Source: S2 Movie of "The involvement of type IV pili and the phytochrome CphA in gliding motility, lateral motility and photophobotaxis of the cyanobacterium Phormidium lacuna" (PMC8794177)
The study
The authors disrupt type IV pilus genes and a phytochrome gene in the filamentous cyanobacterium Phormidium lacuna (order Oscillatoriales, no heterocysts) by inserting a kanamycin resistance cassette. They compare mutants with wild type on agar, in liquid medium and in response to light.

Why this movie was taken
It is the wild type reference for the liquid medium assay. Cultures were treated with an Ultraturrax rotating knife, which separates adjacent filaments and cuts long ones shorter. Then 8 ml of suspension in f/2 seawater medium was put in a 5 cm Petri dish without agar and viewed through a light microscope with a 10x objective. Single panel, colour camera; the paper mentions no stain or fluorescent marker for this assay. The elongated green objects are filaments. The methods give 30 s per recording, without time lapse; no clock or scale bar is visible in the frames supplied. The time elapsed since the knife treatment is not given for this clip.

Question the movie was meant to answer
Do wild type filaments move in liquid medium, and if so, which ones, in what direction relative to their long axis, and how are they arranged?

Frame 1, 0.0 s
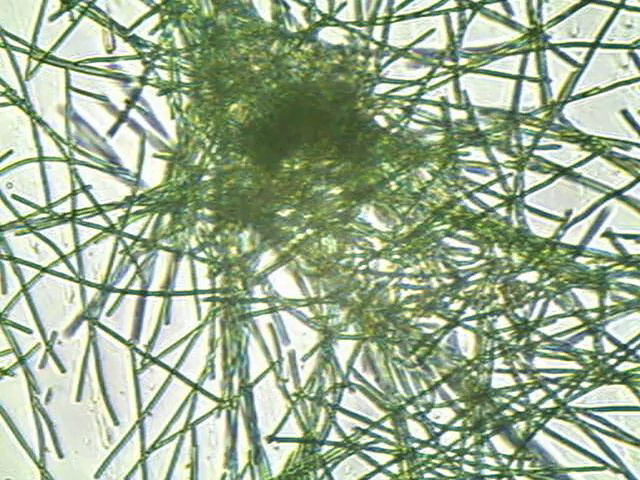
Phormidium lacuna grows as unbranched filaments, each a single row of photosynthetic cells, seen here without stain because their own chlorophyll and phycobiliproteins absorb light. Filaments of this order typically glide along their long axis without flagella. In other filamentous cyanobacteria, type IV pili are thought to drive this by extending, attaching and retracting, with secreted polysaccharide helping adhesion; older models credit slime extrusion alone. The pilus mutants test that requirement, and this wild type shows what an intact system does in liquid, where a filament can pull only on the dish floor or on its neighbours.

At this moment the filaments are strongly associated rather than evenly dispersed. A core too dense to resolve sits in a looser mesh, and many filaments radiate from it, some in near-parallel bundles, while others cross at varied angles. Short, blunt-ended pieces lie among long ones, consistent with knife cutting, and gentle bends show that the filaments are flexible. Blurred filaments lie at other depths, so the aggregate is three-dimensional. The cluster could have reassembled through motility and adhesion after cutting, or be an incompletely separated remnant; the time since treatment is unknown. One frame cannot show whether any filament is moving.

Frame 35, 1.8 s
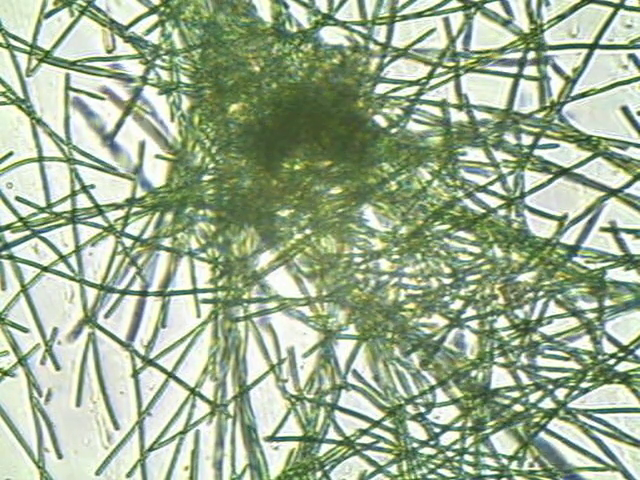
Some filaments are already sliding along their own long axes while the aggregate as a whole stays put, the first sign of active motility in liquid. Several free ends below and beside the core have shifted by roughly a filament's width or less. One filament in the looser mesh below the core pushes its tip outward, as do ends of two or three peripheral filaments, while a short piece nearby slips slightly the other way. Neighbours moving differently, with the core and many crossing filaments fixed, argues against bulk flow, although shifts this small need longer observation.

Such lengthwise sliding fits pili or slime working against an adjacent filament or the dish floor, but the movie shows neither. The largest movement is sideways and at another depth: beside the core, a large out-of-focus filament swings coreward by about two widths while it changes sharpness. This could be pivoting about an embedded end or local liquid movement, so it says less about gliding. No filament visibly joins or leaves the cluster, so its origin remains open.

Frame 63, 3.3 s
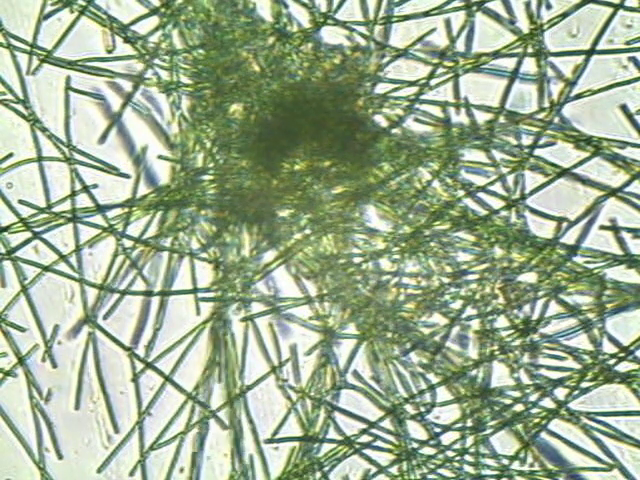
The upright bundle beneath the core suddenly splits, the first sign that filaments here are held under load. At about 3.1 s, within roughly 0.15 s, its lower part separates: most of the strands shift outward by about three widths, a filament on the other side stays straight, and gaps open that remain. Frames taken during the jump are smeared by the motion, but the change is confined to this bundle and the arms near it, so it is real. It is far faster than gliding and probably passive: sliding filaments may have strained the bundle until a contact gave way, although no contact is resolved.

Elsewhere filaments keep sliding individually, in opposing directions along their axes, while the dense core holds its place. On the left flank, one filament draws its core-facing tip back by about a filament's width, while one farther out advances its outer end toward the core. Below the core, an oblique filament extends its tip past a crossing neighbour. Inward and outward movement so close together further weakens bulk flow and shows no common direction relative to the aggregate. The out-of-focus filament beside the core now lies nearer to it, probably still pivoting or drifting.

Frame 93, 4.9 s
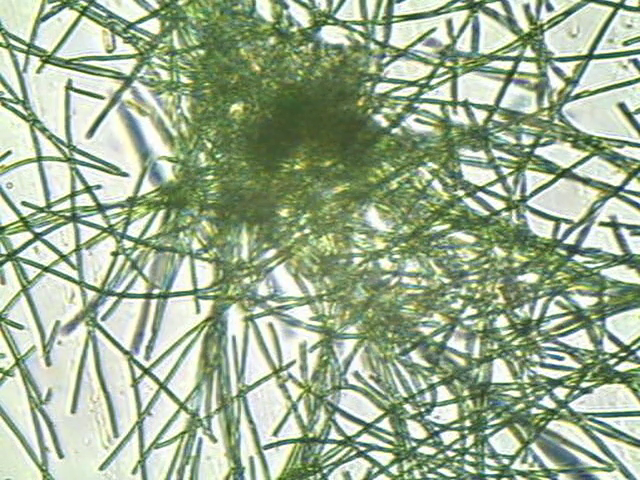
Individual filaments continue to move while the core holds its place, and the clearest movement is now sideways. On the core's left flank, a straight filament swings its outer end away from the aggregate by between one and two filament widths, at a fairly steady rate and with little lengthwise travel. It is probably pivoting where the mesh grips it: lengthwise traction on the embedded part, by pili or slime, or pushing by neighbours could turn the free arm like a lever. The nearby out-of-focus filament drifts the opposite way, toward the core, so a shared current is an unlikely explanation.

Lengthwise sliding is subtler here. Farther out, two roughly parallel filaments appear to shift toward the core by less than a width. Close to the core, a filament end now looks arched over a neighbour's tip, suggesting bending or contact, although overlap at different depths could look the same. No filament clearly joins or leaves the aggregate.

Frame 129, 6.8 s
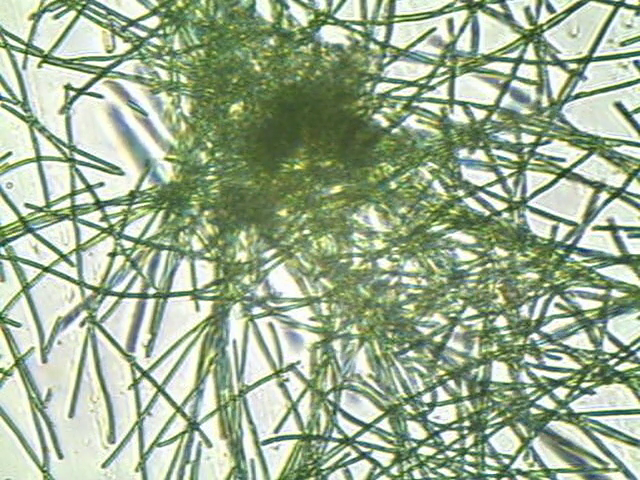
A filament on the core's left flank keeps swinging its outer end away from the aggregate, now by roughly five filament widths at a fairly steady rate, until the tip overlaps the end of an upright neighbour. Its angle changes throughout, so it is still rotating about a held inner part, probably driven by traction or pushing within the mesh. The overlap may be contact or only crossing at different depths.

The large out-of-focus filament beside it has reversed and now also tilts outward, so its opposite drift no longer argues against a local current here. The upright neighbour, however, does not move sideways at all. It slides along its own axis instead: since the start its tip has withdrawn at a constant rate of about 0.4 filament widths per second, nearly three widths so far. Such straight, steady travel is what gliding should look like, and it makes broad flow unlikely. Between the two swinging filaments, a short filament piece turns from bright to dark and sharpens, probably as it changes depth.

Elsewhere, lengthwise sliding continues in both directions: a filament tip facing the core withdraws by about a width while others just below it edge inward, and beneath the core some ends advance as others retract. The core stays in place.

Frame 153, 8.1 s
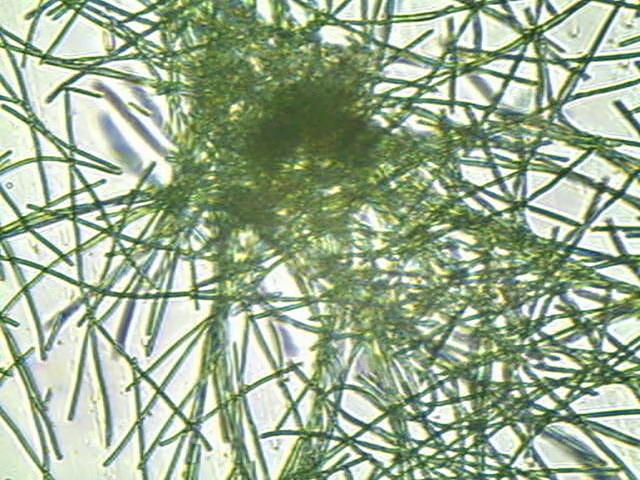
The filament that was pivoting on the core's left flank keeps turning outward: its tip now passes beyond the upright neighbour it overlapped, travelling about two to three more filament widths. The neighbour's end is not visibly dragged or bent, so the overlap was more likely a crossing at different depths, or loose contact, than firm adhesion.

The larger sideways movements now include several out-of-focus filaments. Beside the core, one blurred arm tilts farther outward while its neighbour sharpens and looks longer; others below and to the right of the core also shift or change focus. These filaments probably project into the liquid, where a free arm can swing with little resistance while its inner part is held or pulled in the mesh. Local liquid movement could contribute, but many in-focus neighbours barely move. The short piece between the arms loses its dark outline and looks shorter, suggesting further tilting.

Lengthwise shifts of in-focus ends remain about a width or less, and the core stays in place.

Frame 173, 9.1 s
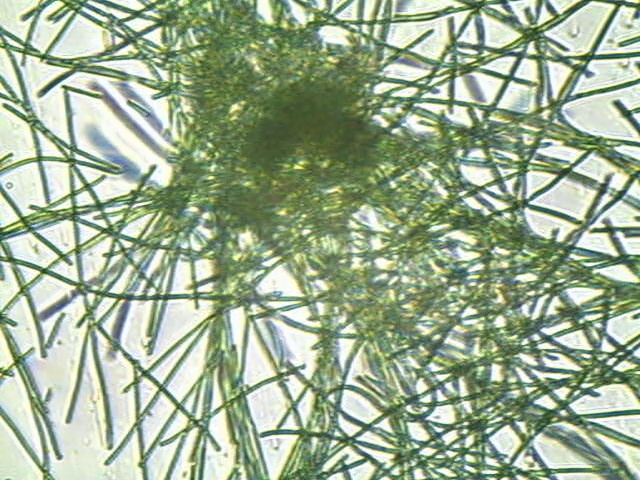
Filaments anchored in the mesh keep swinging their free arms outward while the core stays put. The filament followed on the left flank carries its tip another one to two widths beyond the upright neighbour, which again is neither dragged nor bent, supporting a crossing at different depths. One blurred arm beside the core tilts the same way at a steady rate, yet the blurred arm next to it hardly moves. That argues for traction or pushing at each filament's own anchorage, although a very local flow could add to it. The short piece between them regains a sharp outline, probably by changing depth once more.

Below and left of the core, an out-of-focus filament becomes sharper along more of its length and separates visually from a short piece beneath it, probably by tilting toward the focal plane. Lengthwise sliding also continues: below the core, a couple of filament ends advance outward by about one width or slightly more, though some of this shows only when compression refreshed the image.

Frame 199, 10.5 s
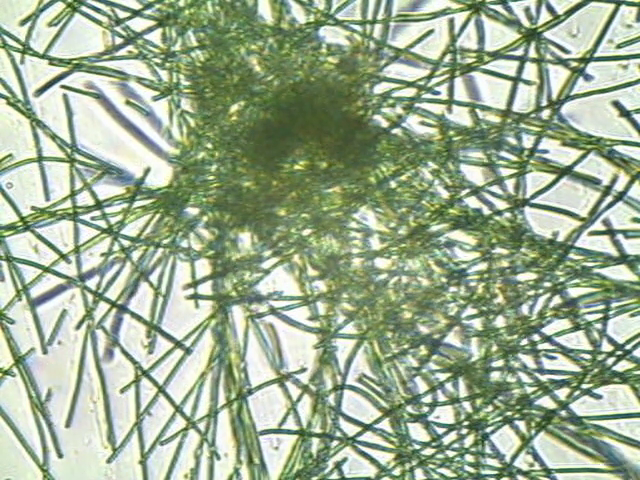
A bent filament below and left of the core suddenly straightens, showing again that filaments in this mesh can be held under elastic strain. Its inner end had lain curved against the looser mesh under the core. At about 9.4 s, within roughly a tenth of a second, that end swings away by roughly nine filament widths and then stays straight, while its outer part barely moves. This is far too fast for gliding and looks like passive recoil, as in the bundle that split at 3.1 s. Probably sliding or pushing had slowly bent it against a sticky contact, through pili, polysaccharide or simple entanglement, which then gave way. The blunt end left at the old contact lies nearer than the recoiled filament must have reached, so it is more likely a neighbour that had been overlapped than a broken-off part, although breakage is not excluded.

An out-of-focus filament crossing nearby shifts by one to two widths at about the same time, perhaps jostled. Right of the core, at about 10.4 s, another filament jumps sideways by about two widths within a tenth of a second, so such releases are not unique. Beside the core, the blurred arm keeps tilting outward steadily, while its neighbour and the core stay nearly still.

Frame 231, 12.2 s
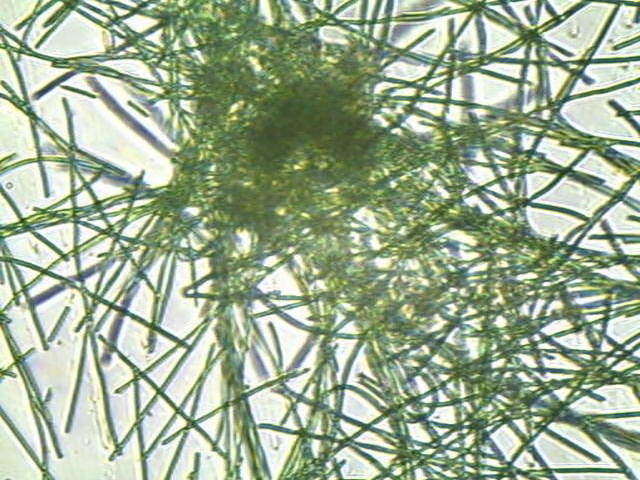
Free filament arms below the core are now swinging through depth while the core stays put, so movement in this liquid culture is not confined to the dish floor. In the gap under the core, one blurred short filament gradually sharpens, while the filament beside it loses focus and shifts a width or two toward the adjacent bundle. From about 11.6 s, another blurred filament emerges on the far side of the gap and becomes more distinct. These opposite focus changes rule out a focus adjustment. Most likely the filaments are pivoting where the mesh holds them, pushed or pulled by hidden neighbours, although a small local flow could help turn arms this free.

Left of the core, the blurred arm keeps tilting outward and now appears longer. In-focus filaments nearby show only lengthwise shifts of up to about a width, with a few tips below the core moving outward. No large abrupt release stands out in this interval, so the jumps at 3.1, 9.4 and 10.4 s look like brief events set against slower, continuous motion.

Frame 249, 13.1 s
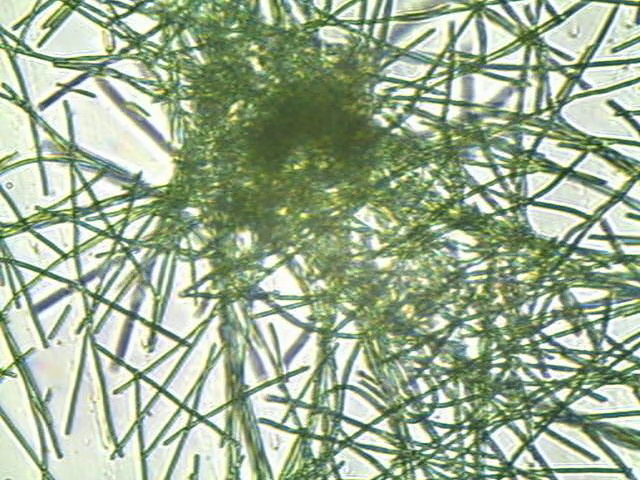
Several out-of-focus arms left of the core now move in a similar direction, so liquid or the aggregate's upper layers may be carrying them together. The large blurred arm reverses its outward tilt, its free end coming back toward the core by about a width. The dark filament near the upright neighbour, the same one that swung outward across it earlier, also turns back, and two blurred filaments lower down shift their outer ends coreward by roughly one to two widths. Most in-focus filaments between them do not move sideways, so any flow is confined to another depth. This weakens my earlier explanation of independent traction at each anchorage, although traction on shared hidden filaments remains possible.

Beside the blurred arm, the short piece loses its dark outline as the arm overlaps it, probably through changed depth or overlap. Right of the core, another blurred filament becomes steeper and clearer, so the movement is not uniform across the aggregate. These swings alone cannot demonstrate active motility; the opposing lengthwise sliding seen earlier remains the stronger evidence.

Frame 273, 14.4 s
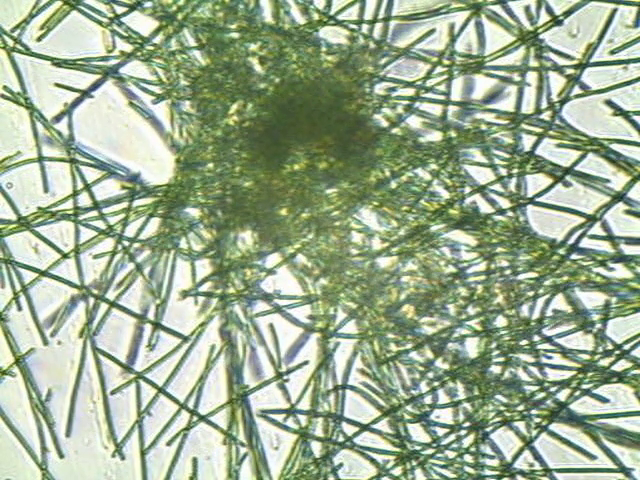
The layer of out-of-focus filaments left of the core keeps swinging coreward together, which favours a shared cause over separate traction at each anchorage. The large blurred arm's free end moves inward by about two more widths, and the dark filament near the upright neighbour shifts sideways by about two to three, faster at first and then slowing. Two blurred arms lower down follow by one to two widths, and one changes sharpness as it probably tilts through depth. Most in-focus filaments do not shift sideways, so local liquid movement or shared hidden filaments could be carrying this layer.

The dark filament now reaches the upright neighbour's tip, which no longer projects as far because it is gliding away: the tip has kept withdrawing along its axis at the same 0.4 widths per second as before the two met. It is therefore being neither pushed back nor merely hidden. Below the core, a filament's free end also swings away by nearly two widths, while another tip nearer the left flank advances lengthwise by roughly one width. These steady advances fit continued gliding, but pili or slime remain unseen.

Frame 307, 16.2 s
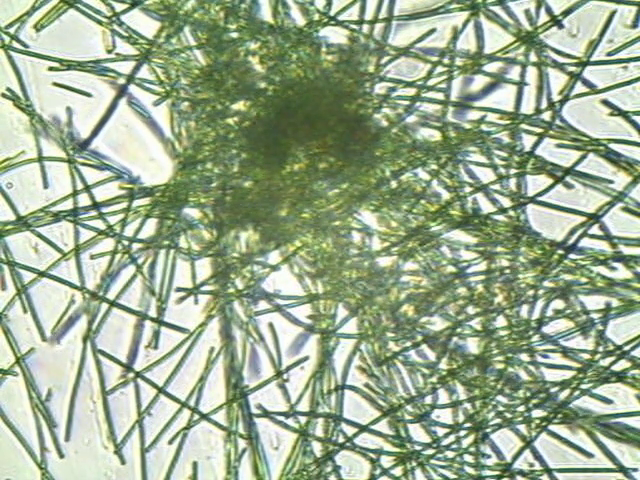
The dark filament left of the core swings coreward faster than its neighbours, so this out-of-focus layer is not moving as a rigid sheet. Its tip hesitates until about 15.0 s, then crosses the upright neighbour in jerky steps, the fastest near 15.9 s, and travels roughly four to five widths in total. The filament also becomes steeper while its inner part shifts coreward, which suggests pivoting around a moving or distant hold. The jerks could be brief catching on filaments it crosses; liquid movement, or a pull on its hidden inner end, could drive it, and the movie cannot separate them.

The upright neighbour is not disturbed by the crossing. Its tip reappears slightly less than a width farther back, just where its steady lengthwise glide would have taken it, so the two probably cross at different depths.

Blurred arms lower down continue coreward by one to two widths, and a blurred filament right of the core becomes darker and more continuous, probably by tilting. The core stays put. In-focus tips travel only about a width or less, but at an unchanged pace, which is how slow, continuous gliding appears over so short an interval.

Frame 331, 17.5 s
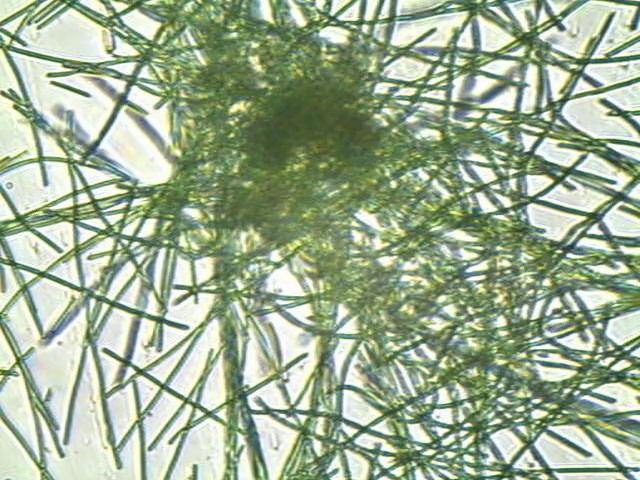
The blurred filament layer left of the core no longer swings coreward together. The dark filament near the upright neighbour slows, its tip moving on by only about one to two widths, while two blurred arms lower down reverse, their tips shifting outward by roughly one to two widths. One of these sharpens progressively and looks longer, probably as it tilts toward the focal plane. The large arm beside the core also becomes longer and stands clear of the short piece it had overlapped. This weakens the idea of one shared flow; local liquid movement, or separate pulls on hidden inner ends, could produce it.

In the gap below the core, two blurred filaments fade from view and a sharper neighbour loses focus, so arms there are tilting or moving to another depth. Opposite changes elsewhere argue against a focus adjustment.

In-focus filaments add only small lengthwise shifts: an oblique filament below left appears to withdraw its outer tip by about a width, while a short piece near the dark filament edges outward. The core holds its place.

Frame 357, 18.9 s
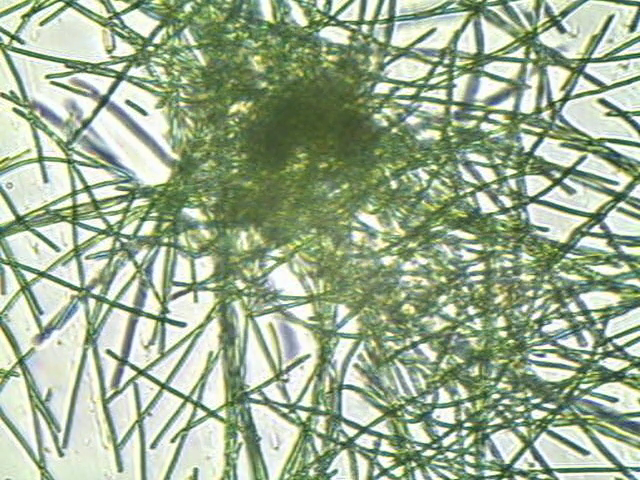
The out-of-focus layer left of the core now swings outward almost as a unit, while the core and most in-focus neighbours do not move sideways. The dark filament near the upright neighbour reverses its coreward travel, its lower tip moving outward steadily by roughly two to three widths. The large arm beside the core shifts the same way, clearing the short piece so that it again shows whole and sharp. The arm beyond it extends or tilts outward by about three to four widths, and the blurred arms lower down continue outward by about one width.

The mixed directions at 17.5 s now look more like a staggered turnaround than independent movement. Reversal across several arms favours slow local movement of liquid, or of shared hidden filaments, over a motor at each anchorage.

In the gap below the core, one filament broadens and blurs further, probably tilting away from focus. In-focus tips each slide by only about half a width, but they keep the speed and direction they have had from the start, untouched by the reversal of the layer beside them. That independence supports gliding.

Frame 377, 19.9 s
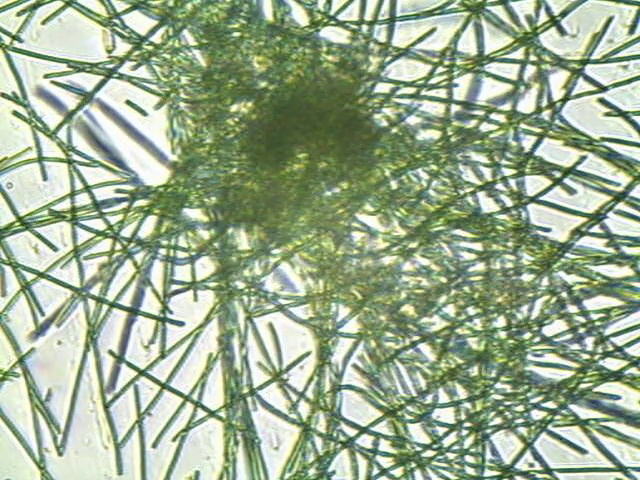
The outward swing of the out-of-focus layer left of the core continues, again with little movement in the core or most in-focus neighbours. The dark filament near the upright neighbour carries its lower tip another three to four widths outward and becomes less steep. The arms beside the core realign, and two lower-left tips shift outward by about a width, one losing focus. This shared direction still fits slow local liquid movement, or hidden filaments being pulled together.

The fastest changes are in the gap below the core. A broad blurred filament sweeps toward the adjacent bundle and fades within about half a second, while a dark oblique segment appears near the gap's upper edge. For a moment both are visible, so the segment is probably a second filament or another part of the first. Then, at about 19.8 s, two crossing filaments that met at the upright bundle spring apart within a tenth of a second, one free end jumping by four to five widths. This is another abrupt release, probably of a contact at the bundle after strain built up, although the contact is not resolved.

Nearby, an in-focus oblique filament advances its tip lengthwise by up to about a width, consistent with steady gliding.

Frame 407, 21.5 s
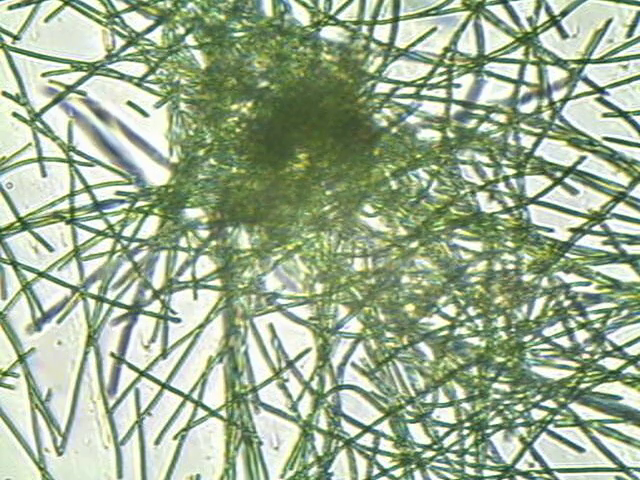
A blurred arm low on the left flank jumps, another sudden release amid slow motion. At about 21.3 s, within roughly a tenth of a second, it shifts coreward by more than a width, its upper part is displaced, and short oblique filament pieces come into view beside it and stay. They are probably ends that it had covered or held, not arrivals. Arms beside the core shift at the same moment, suggesting that tension is passed through the mesh.

The rest of the out-of-focus layer no longer shares a direction. Beside the core, the two large blurred arms converge at their outer ends: the one nearer the core tilts outward by one to two widths, while the other comes back slightly and sharpens. The dark filament does not stall with them: its tip, now clear of the upright neighbour, keeps swinging outward by about four widths. Crossing arms pushing on each other, separate pulls on hidden ends or uneven liquid movement would fit.

In the gap below the core, the dark segment fades, while a blurred filament right of the core becomes more distinct, so arms still tilt through depth independently. In-focus filaments glide on in both directions, an oblique one below left withdrawing its core-facing end by up to a width.

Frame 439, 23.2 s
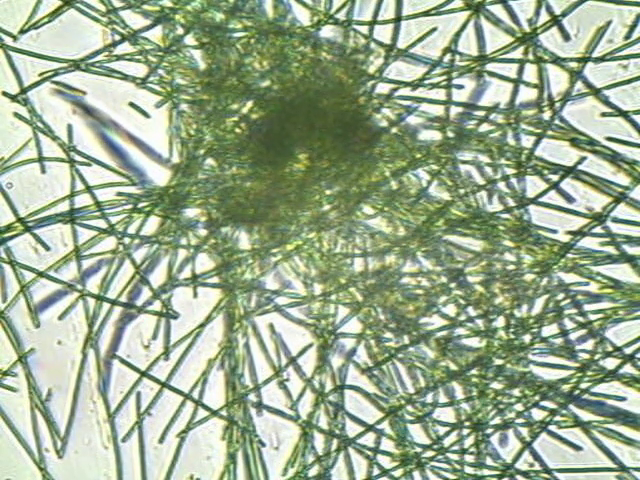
Liquid-exposed filament arms keep tilting and crossing while the core stays put, now mostly without a shared direction. The largest movement is still that of the dark filament on the left flank, which swings its tip outward by about five more widths at a steady rate and passes over in-focus filaments without dragging them. The two large blurred arms beside the core converge further until their outer parts overlap, and neither visibly deflects the other, so a crossing at different depths is more likely than adhesion. Lower down, one arm moves its outer end back toward them by roughly two widths and broadens, probably tilting farther from focus. The arm that jumped at 21.3 s now looks bent where one of the exposed oblique pieces meets it; overlapping filaments could give the same outline. Weak local liquid movement, or pulls on hidden inner ends, remain equally possible.

Right of the core, the blurred filament that had become distinct fades again, while a small dark oval becomes clearer lower down, perhaps a filament seen nearly end-on.

In-focus tips shift by about a width or less. The upright neighbour withdraws lengthwise by nearly a width, at the same rate as at the start, which makes it some of the clearest evidence for gliding here.

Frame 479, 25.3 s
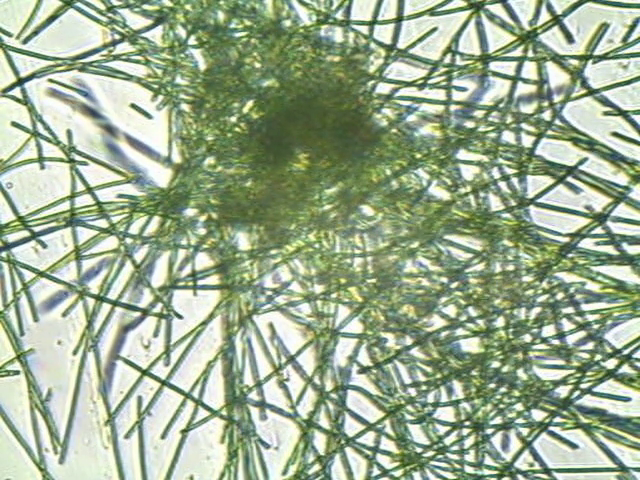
The outermost of the two large blurred arms beside the core swings coreward past its partner, so the pair goes from touching at the tips to forming an open X. Its tip emerges beyond the other arm at about 24.6 s and clears it by roughly two to three widths, without visibly bending or dragging it. This strengthens the reading that they cross at different depths. The lower-left arms move only about a width, one fading, so this swing belongs to one arm; a pull on its hidden inner end or very local liquid movement could drive it.

Right of the core, another blurred filament gradually becomes distinct, and the small dark oval lower down looks longer, supporting a filament tilting from a nearly end-on view.

In-focus filaments keep sliding lengthwise in opposite senses. Below left, one advances its outer tip by about a width, separating from a neighbour's tip, while an oblique filament withdraws its outer tip similarly and the upright neighbour retreats slightly more. The core stays put.

